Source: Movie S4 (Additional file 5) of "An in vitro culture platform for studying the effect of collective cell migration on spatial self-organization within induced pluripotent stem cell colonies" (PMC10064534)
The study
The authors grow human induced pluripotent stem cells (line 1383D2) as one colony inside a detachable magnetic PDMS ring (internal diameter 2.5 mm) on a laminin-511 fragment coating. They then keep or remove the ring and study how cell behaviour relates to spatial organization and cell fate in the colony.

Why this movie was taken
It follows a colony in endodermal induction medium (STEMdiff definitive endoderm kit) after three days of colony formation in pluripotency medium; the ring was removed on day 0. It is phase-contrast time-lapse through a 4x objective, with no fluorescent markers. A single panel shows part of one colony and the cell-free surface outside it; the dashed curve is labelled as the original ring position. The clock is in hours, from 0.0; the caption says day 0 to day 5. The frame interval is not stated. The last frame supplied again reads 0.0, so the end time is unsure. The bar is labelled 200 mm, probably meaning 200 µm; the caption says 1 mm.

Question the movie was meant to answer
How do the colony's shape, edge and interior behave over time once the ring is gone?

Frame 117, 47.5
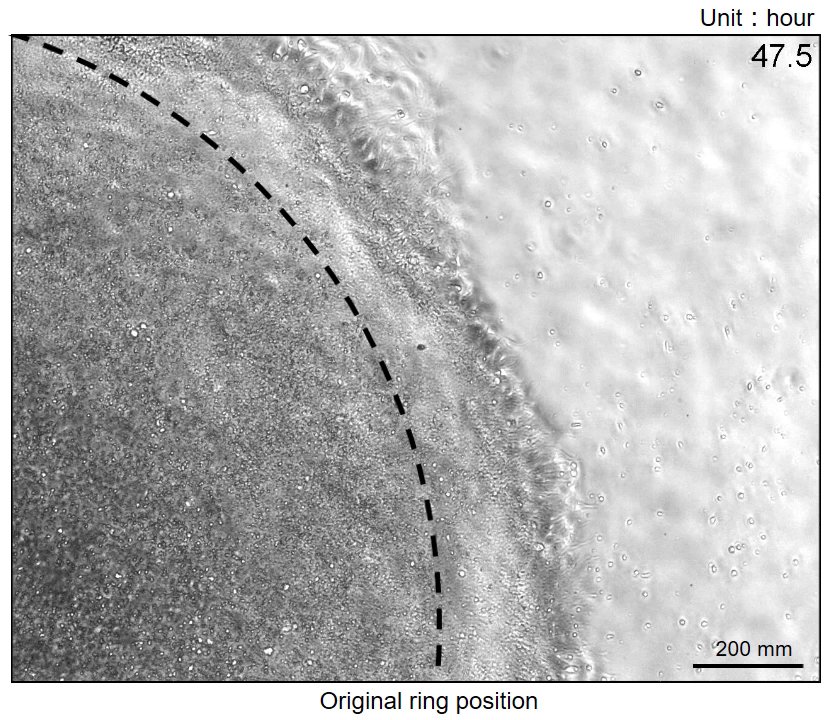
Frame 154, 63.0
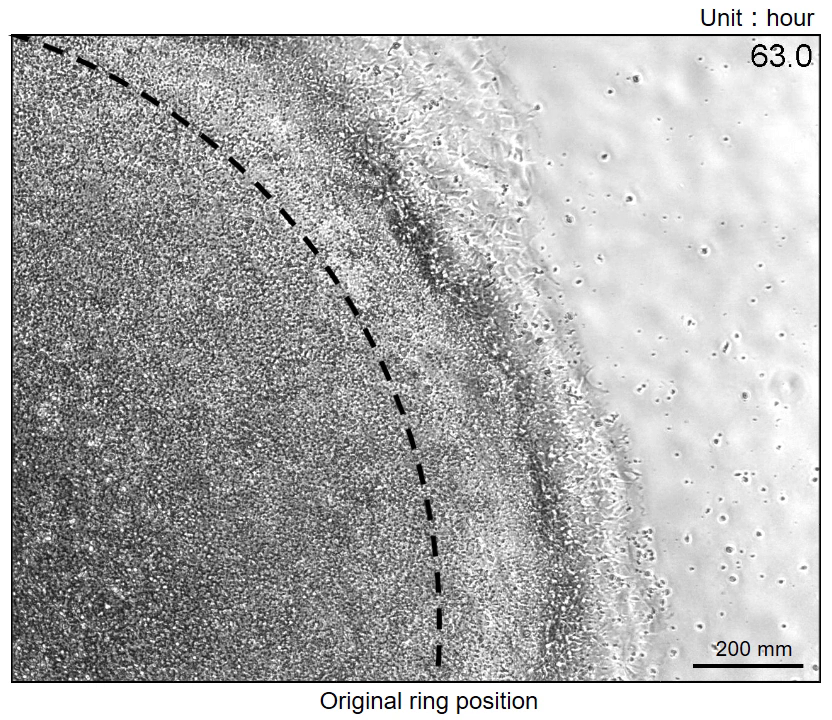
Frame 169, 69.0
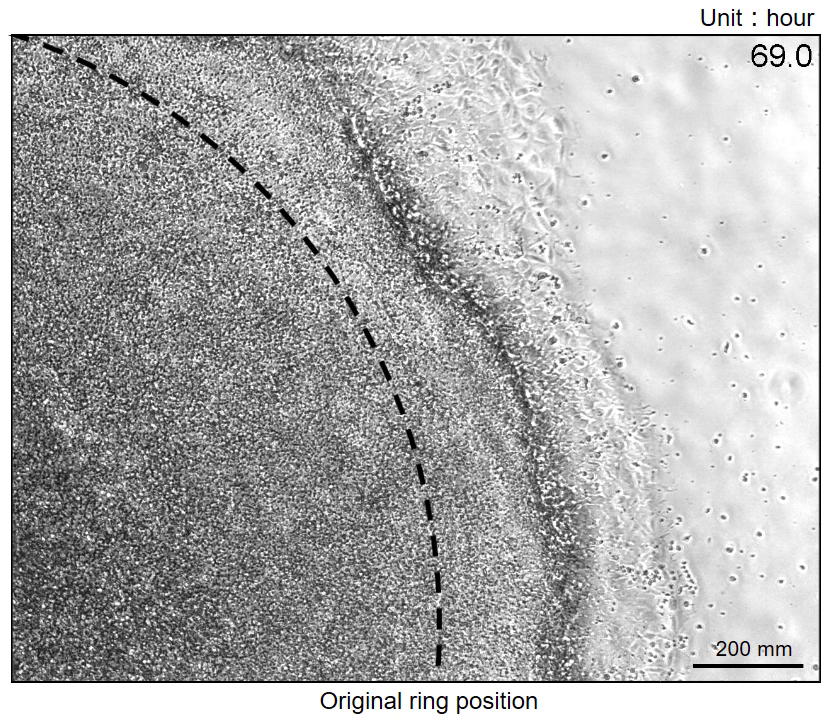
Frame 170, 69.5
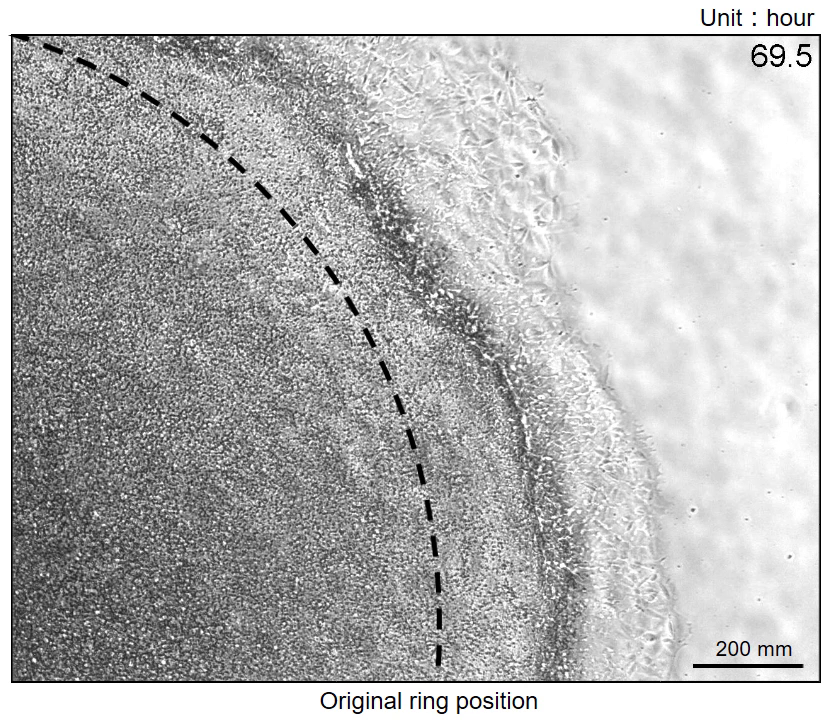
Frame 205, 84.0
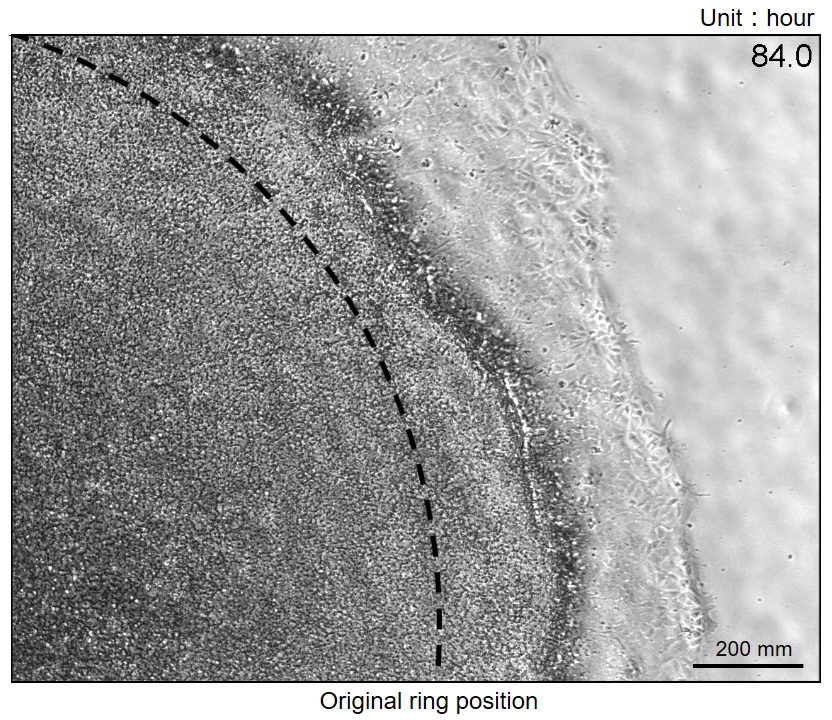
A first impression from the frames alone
The packed sheet's edge stays near the position the front held at about 47.5 h. Seen: packed tissue and front advance together until about 48 h. The packed edge then nearly stops (40 µm or less from 63 to 120 h, per the notes), while the outgrowth adds hundreds of µm. Along the lower rim the stalled edge lies close to the 47.5 h front, just when an inferred medium exchange occurs. Behind the second lobe it lies about 100 µm inside that front, so the match is local. Inference: cells may switch state within a short window, fixing a boundary between cells already outside and the packed sheet. This would be a temporal commitment boundary, unlike gradual thinning of one sheet.

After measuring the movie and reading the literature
Packed colony edge stalls while thin sheet spreads
After the ring is lifted, the dense part of one stem-cell colony nearly stops spreading at two to three days while a thin sheet keeps moving out; the stopped edge lies where the front stood at about 47 h in most of the rim viewed but not in one lobe, and image texture keeps flowing outward at the edge, so a line frozen everywhere at one moment is unlikely.

What cannot be tested comes first: no cells were tracked individually, there is no live fate marker, and induction timing was not varied. This is one colony, one stretch of rim.

When the ring is lifted, the colony first spreads as a packed sheet; a thin outgrowth then separates from it. The first reader noticed that the packed edge stays behind and proposed that it marks where the front stood at about 47.5 h, as if cells committed then.

The stall is real. The dish shifts at four breaks, by up to about 46 µm, so I registered the sheet and mapped it around the ring's centre. In 3 of 3 sectors the packed edge creeps outward after 49 h, then moves little, ending 311, 284 and 228 µm beyond the ring, while the front reaches about 640 µm by 105 h where it stays in view. The slowing is gradual.

The match to the 47 h front is uneven. In 9 of 12 blocks the front passed the later edge at 43-50.5 h, which favours the reader. In 3 of 12, one early lobe, it passed at 32-39.5 h, and the edge ends 109 µm inside the 46.5 h front. Across the arc, a plain circle fits better (SD 36 µm) than any earlier front (52 µm or more), though that lobe contributes much of the misfit. A single colony-wide moment is unlikely, not excluded.

Does tissue cross the line? Texture at the edge moved farther than the edge in 12 of 12 blocks, but in 3 the excess lies within the measuring window. An imposed shift was recovered. Narrower-window tracers are less generous: from 20 µm inside, 6 of 8 got out if started at 49 h, and 4 of 8 from 60 or 70 h; from 60 µm, 1 of 8; from 80 µm, none. Kymographs show tracks leaving the edge at many times. So outward passage is limited to a narrow strip, weaker later, and an uncrossed line slightly deeper remains possible.

The paper supplies the structure: a tall ridge, OCT3/4 and E-cadherin inside, FOXA2, SOX17 and N-cadherin outside (Figs 6, 7). It describes the boundary but plots no time course. Daily medium change weakens any special role for 47.5 h.

My reading is a nearly stationary ridge whose outer strip feeds or is stretched into the thin sheet, much as aggregates spread into monolayers (PMC11285874). Cause, cell transfer and fate change are untested, and no other live movie exists to repeat it.

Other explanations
1. Temporal commitment boundary set near 47.5 h. For: 9 of 12 blocks have the front passing the later edge at 43-50.5 h; lower rim within about 10 µm; tissue deeper than about 60 µm almost never crosses. Against: 3 of 12 blocks are 8-15 h early, with a 109 µm mismatch; the edge slows gradually; texture flows outward at the edge afterwards; media were changed daily, so 47.5 h is not special. As one colony-wide moment: about 10%. Untested: shifting the medium exchange.

2. Fate or adhesion boundary (OCT4+/E-cadherin+ inside, FOXA2+/SOX17+/N-cadherin+ outside). For: the paper's day-5 to day-7 stains. Against: no live reporter; FOXA2/SOX17 begins on the ridge, so fate line and optical edge need not coincide. Compatible with the best reading; about 60% alongside it.

3. Position set by the old ring (thick day-0 rim). For: a concentric circle fits better than any front tested (SD 36 versus at least 52 µm). Against: the edge is 228-311 µm beyond the ring here but close to the dashed line in Fig. 6B; a smooth front gives a smooth edge anyway. About 20%.

4. Growth of the outgrowth alone, with only stretching at the ridge and no cell transfer. For: the velocity gradient is what stretching from a fixed line gives, and half the sectors show no crossing from -20 µm after 60 h. Against: velocity at the edge is above zero in 9 of 9 windows. Divisions and density were not measured. About 25%.

5. Stage or focus artefact. For: real shifts and focus breaks. Against: the stall holds after registration and within the uninterrupted 70-111 h run. About 5% for the stall; alignment across 47.5 h stays uncertain by some 10-20 µm.

The percentages overlap because 2 and 3 can hold together with the best reading.

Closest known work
PMC10064534 (source; opened): nearest. Same colony, boundary, ridge and two fates at the end point. Left as new: only the time course of the boundary, its uneven relation to earlier front positions, and the texture flow at it.

PMC11285874 (opened at matching passages): a cell aggregate spreads by expanding a monolayer, and the unconfined aggregate is finally depleted. Same: thick reservoir next to a spreading thin sheet. Differs: other cell system, no differentiation, dome and not a rim ridge; its confined case is an inward bulk flow.

PMC13120680 (search opening only): cadherin switching in hPSC primitive-streak differentiation, no released colony described there. PMC7728446 and PMC5807051 (search openings only): radial fate patterns in micropatterned colonies.

Six searches, titles and abstracts only, found no other released iPSC colony with a stalled packed edge.

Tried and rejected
Unregistered comparison: rejected because of stage shifts. Low-pass and dash-containing registration tiles: gave zero or inconsistent shifts, as fixed illumination and the burnt-in dashed line dominate. First boundary detector (steepest gradient): jumped between the sides of the ridge; replaced by a minimum-cost path. The second still reads 36 µm SD at 113-119 h against 27-30 µm at 76-110 h, perhaps a focus effect after 111.5 h. Front after 47.5 h: spiky from debris, so position comparisons use 46.5 h; the block crossing times above 47 h (3 of 12 at 48.5-50.5 h, one at 47.5 h) carry that uncertainty. A first script failed on an argument error. Single-cell tracking, density and division counts: not done; cells in the packed region and ridge are not resolved at 4x. The wide-window flow result (12 of 12 blocks) was weakened by the narrower-window tracers (4-6 of 8), so the claim was narrowed.

